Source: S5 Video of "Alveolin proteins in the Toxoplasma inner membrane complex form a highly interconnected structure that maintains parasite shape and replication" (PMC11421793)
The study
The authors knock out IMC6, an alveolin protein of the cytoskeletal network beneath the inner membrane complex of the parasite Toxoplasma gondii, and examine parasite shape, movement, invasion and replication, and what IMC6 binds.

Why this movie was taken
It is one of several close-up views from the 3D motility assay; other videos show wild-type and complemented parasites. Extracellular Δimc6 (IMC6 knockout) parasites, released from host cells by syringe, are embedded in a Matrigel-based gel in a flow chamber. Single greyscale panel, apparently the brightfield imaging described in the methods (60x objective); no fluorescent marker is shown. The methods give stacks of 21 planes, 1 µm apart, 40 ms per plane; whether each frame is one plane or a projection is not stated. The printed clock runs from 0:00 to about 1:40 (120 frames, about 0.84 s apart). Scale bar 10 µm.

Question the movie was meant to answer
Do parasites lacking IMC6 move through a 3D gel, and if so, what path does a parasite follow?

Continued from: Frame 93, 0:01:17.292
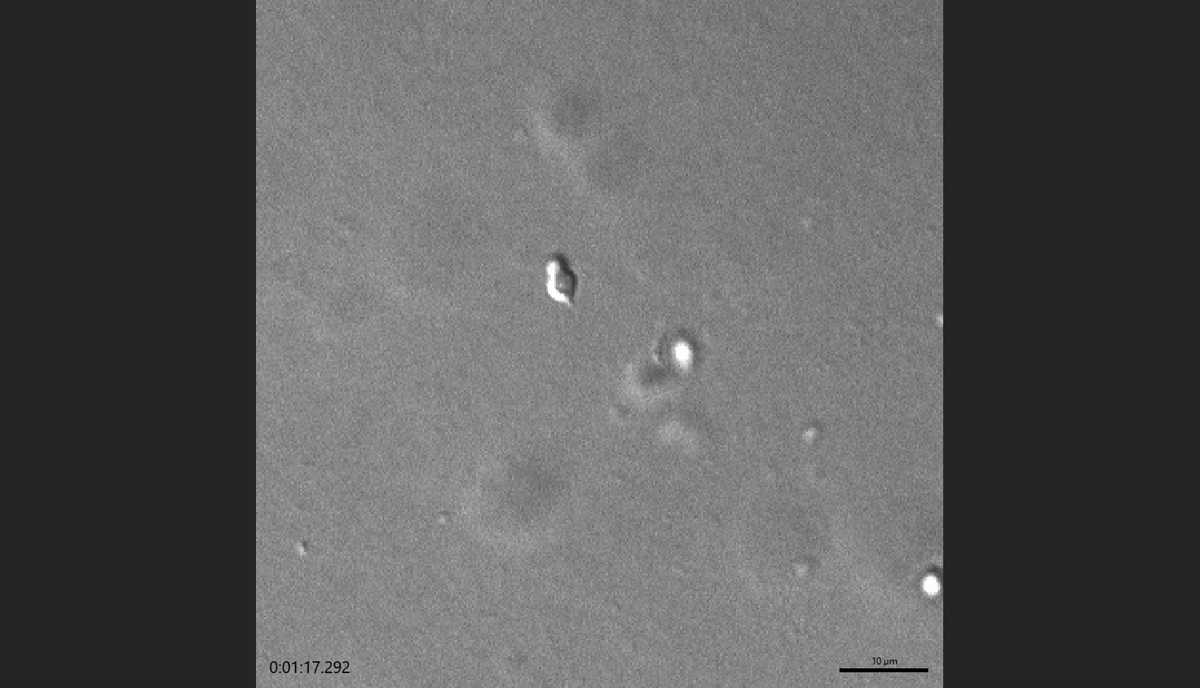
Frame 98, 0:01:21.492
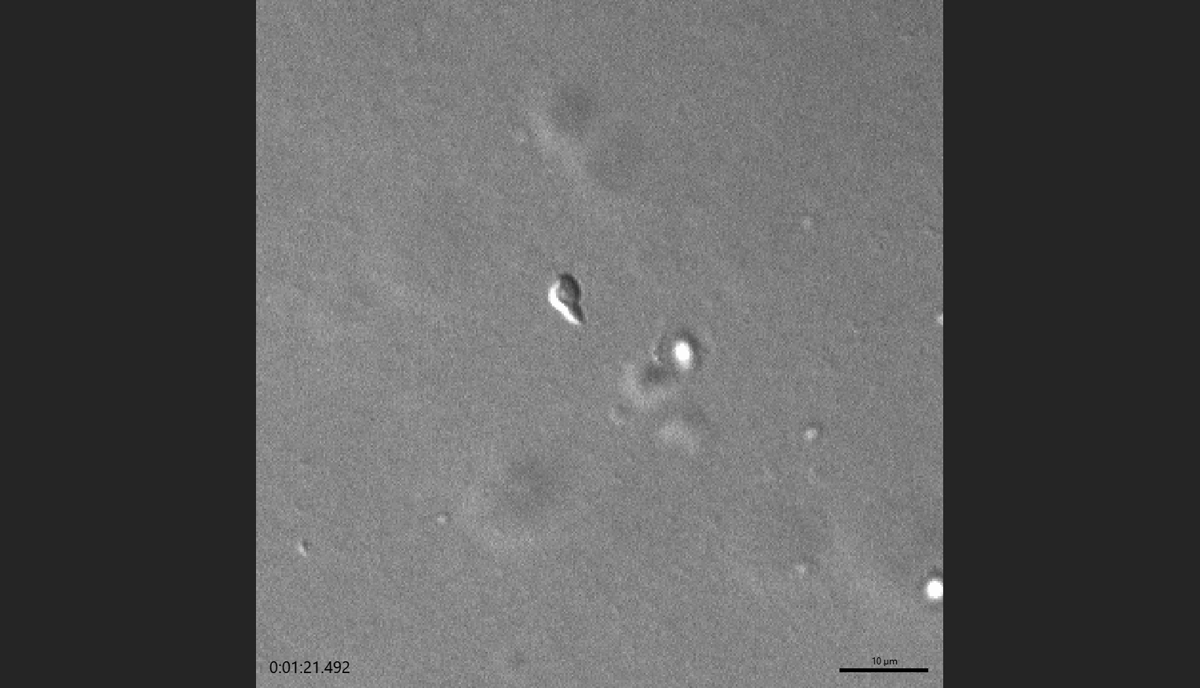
The Δimc6 parasite that started near 60 seconds completes its fastest advance so far, then slows as a new neck forms. Its tapered end moves about 1.7 µm in the first 1.7 seconds, near 1 µm/s and above the 0.6 µm/s average of wild-type tachyzoites in Matrigel (PMC3906025), but less than 1 µm over the next 2.5 seconds. The rounded rear follows, so the whole cell travels roughly 2.3 µm. The burst comes as the rear lobe slips out of the earlier waist and merges into the body, so the cell probably sped up because its tapering rear was leaving the ring of attachment. Travel in depth could hide some of the speed.

The front narrows at once into a bent neck, angled slightly toward the immobile pair, while the rear stays bulbous; the neck then thickens. A second constriction therefore seems to begin as the first ends, as it often does in wild-type parasites (PMC9839348). A tilting, plump-bodied cell could look similar. No full roll can be seen, because the bright and dark flanks are set by the optics in every cell here.

The parasite at the field's margin creeps outward about 0.7 µm and is beginning to leave view. The more central body remains immobile.

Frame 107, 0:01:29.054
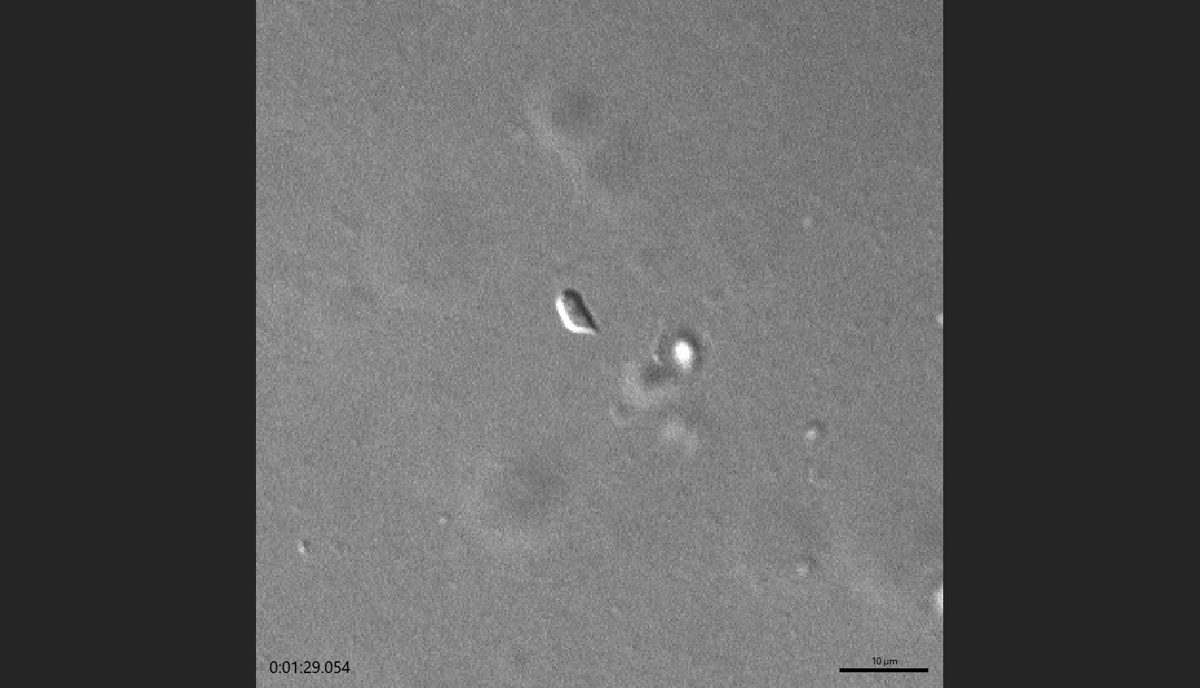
The Δimc6 parasite that started near 60 seconds keeps gliding, but slowly and now along a curving course. Its tip and rear each advance about 2 µm in 7.5 seconds, roughly 0.25 µm/s, so the earlier surge was not sustained although thrust continues. The long axis swings about 20° toward the immobile pair, the tip veering first and the rear following.

The bulb-and-neck outline smooths into a fuller, tapered body with a bent front, closer to the tachyzoite crescent. By the end only a slight narrowing remains, well behind the middle of the cell and close to where the neck had met the bulb seven seconds earlier. The body has probably fed forward through a second attachment ring, wider or weaker than the first, and this slow stretch would be its passage. The narrowing is shallow, so a slow tilt that brings the cell's curvature into view remains a fair alternative. The turn could be part of a corkscrew, but no complete rotation is shown.

The parasite at the field's margin has almost left view, still moving outward by about 1.5 µm. The central body remains immobile.

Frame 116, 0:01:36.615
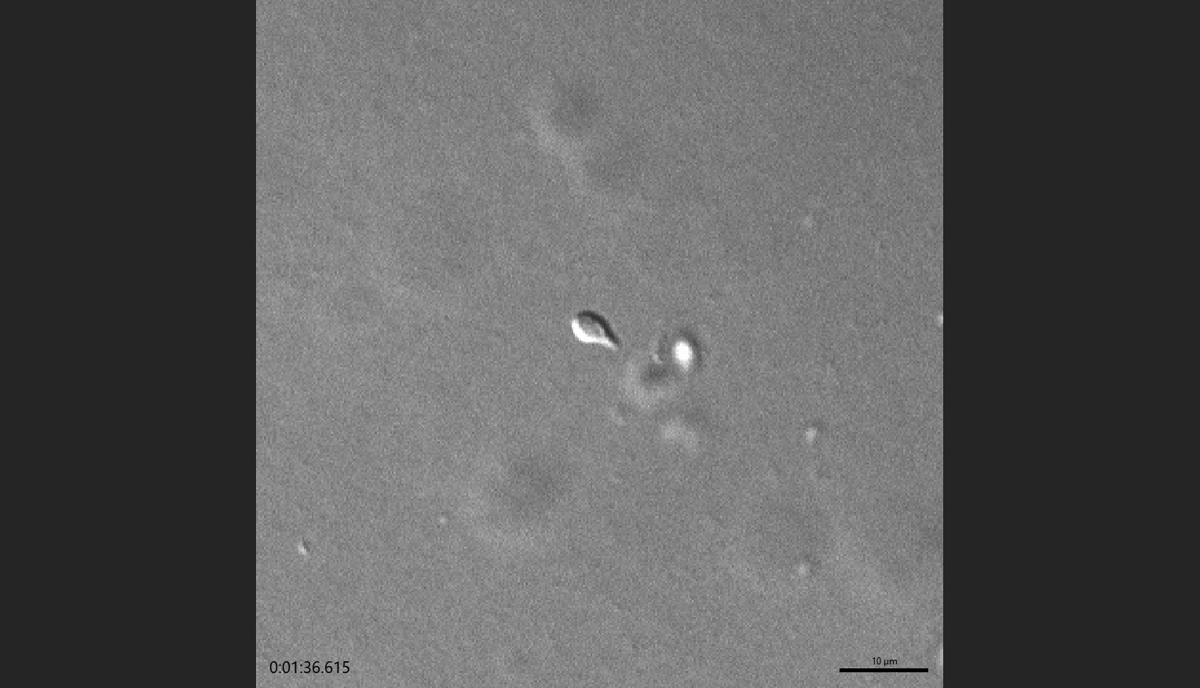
The Δimc6 parasite that started near 60 seconds keeps gliding tip-first while turning. Its tip advances about 3 µm in 7.5 seconds, quickly at first (over 1 µm in 1.7 seconds, peaking near 0.9 µm/s), then at roughly 0.25–0.4 µm/s. Its rear now follows round, so the long axis swings about 20° toward the immobile pair, mostly in the first 3 seconds. The course therefore curves without IMC6, consistent with part of a corkscrew.

From about 92 seconds, just after this burst, the tapered body becomes a rounded rear with a narrow neck about 2 µm long, resembling its outline at 67 and 80 seconds. A neck has thus formed three times, 12–14 seconds apart, the last two with a burst. A repeating cycle of gripping a ring in the gel, drawing the body through and gripping again fits best; the same aspect returning as the cell rolls is the alternative, and the two may go together.

The margin parasite does not stop. Only a sliver stays in view, but it runs 6–7 µm along the edge in these 7.5 seconds, briefly at about 1 µm/s, the fastest it has moved. The central body stays immobile.

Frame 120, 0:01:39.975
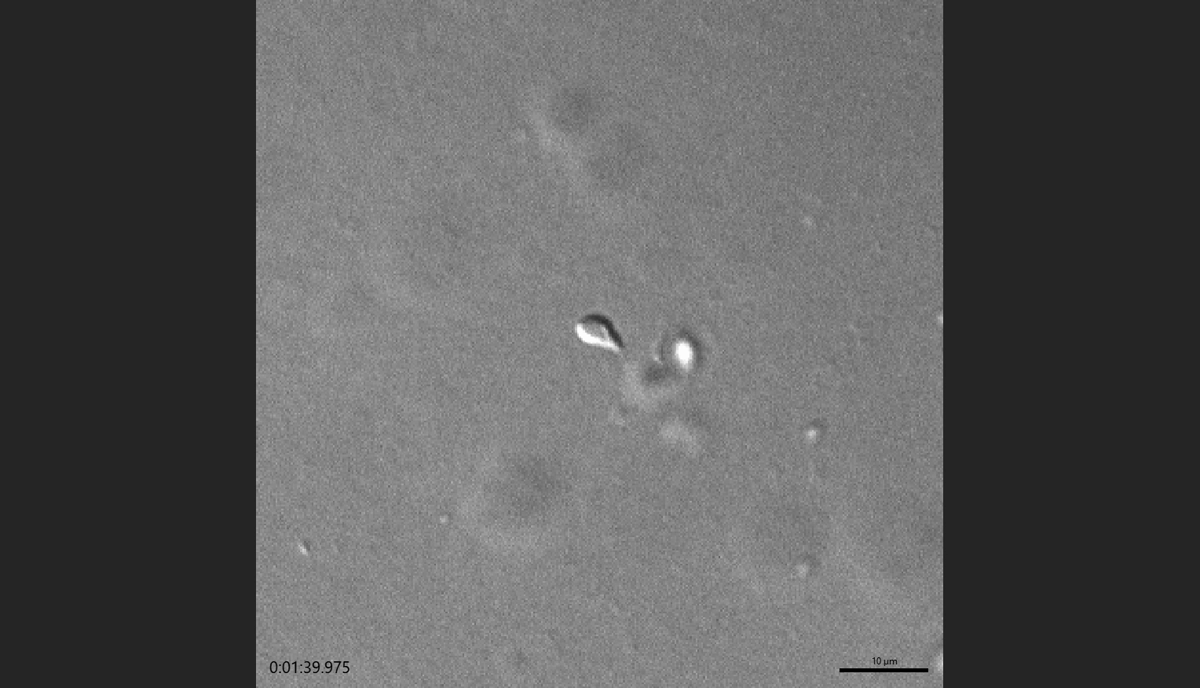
The Δimc6 parasite that started near 60 seconds has nearly stalled but still creeps tip-first. Tip and rear move together by only about 0.7 µm in 3.4 seconds, roughly 0.2 µm/s and falling, along the current long axis, with no further clear turn. Weaker adhesin grip, lower motor output or resistance from the gel could explain the slowdown, as could travel shifting into depth. The neck broadens slightly and merges more smoothly into the rounded rear, with the narrow zone about a third of the way back. In wild-type parasites, too, a cell can stall with a constriction part-way along it (PMC9839348). The margin parasite also slows, moving about 0.6 µm along the edge and showing slightly more of itself. The central body remains immobile.

Over the whole movie, this cell covered roughly 11 µm in about 40 seconds, so the actin–myosin motor can very probably drive sustained gliding through a gel without IMC6. Its course curved, and it advanced in bursts separated by slow, necked stretches, compatible with part of a corkscrew, but no complete helical turn was shown. Any speed deficit needs wild-type and complemented parasites tracked in three dimensions for comparison.

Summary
Tachyzoites glide by actin–myosin thrust coupled to secreted adhesins. From other work, wild-type parasites in Matrigel grip a ring fixed in the matrix, which pinches the body as it is drawn through (PMC9839348). Here two presumed Δimc6 parasites moved among fixed neighbours. One came into view at the margin from about 18 s, rose toward focus while shifting inward until about 45 s, turned back outward, then slid 6–7 µm along the field's edge from about 89 s. The other rested for about 57 s, swung its axis, then glided tapered end first, covering roughly 11 µm by 100 s. It crept at 0.2–0.4 µm/s between two bursts of about 1 µm/s, near 78 s and 91 s, and had nearly stalled by the end. A waist formed behind its tip near 66 s and stayed within about 1 µm of one spot in the gel while the cell passed through; the first burst came as the rear left it. New necks formed at about 78 s and 92 s. The central parasite never moved. The motor therefore very probably works without IMC6, and so, probably, does the ring-like grip.

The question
This movie answers partly. Yes, parasites lacking IMC6 can move through a 3D gel: the frames at 67, 81 and 100 s show one cell successively further along while the central body stays put, which rules out drift. Its path is a stop-and-go course that bends slightly away from the immobile pair, then about 40° toward it. The margin parasite makes a wide turn. Both fit parts of a corkscrew, but neither cell completes a visible helical turn, and depth cannot be measured in this single view. The companion knockout close-ups are titled abnormal trajectories; whether speed, motile fraction or helix shape differs needs 3D tracks of wild-type and complemented parasites.

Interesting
1. The main parasite's waist behaves like the wild-type constriction: it forms at the front, holds its place in the gel, passes to the rear in about 12 s, and is followed by another neck. That is within the wild-type range of 1.6–56 s but above the average of 7 s (PMC9839348). Confidence is fair for the first constriction and low for the later ones. Beads in the gel would show whether the matrix is pulled inward, as in wild type, or pushed aside by a cell squeezing through a gap.

2. This cell is short and plump, about 6.4 by 3.7 µm, against about 8.5 by 3.3 µm for a gliding wild-type parasite in a companion movie. A wider body may take longer to thread the ring, slowing each cycle. This is a guess from one cell of each kind; timing many constrictions against body width would test it.

3. The bright body at the margin at 100 s is the margin parasite itself: the wider-field movie of the same region follows it without a break. Its burst near 90–93 s, at about 1 µm/s, falls close to the main cell's second burst, probably by chance, since the cells are far apart. Tracking many cells would show whether bursts ever coincide.

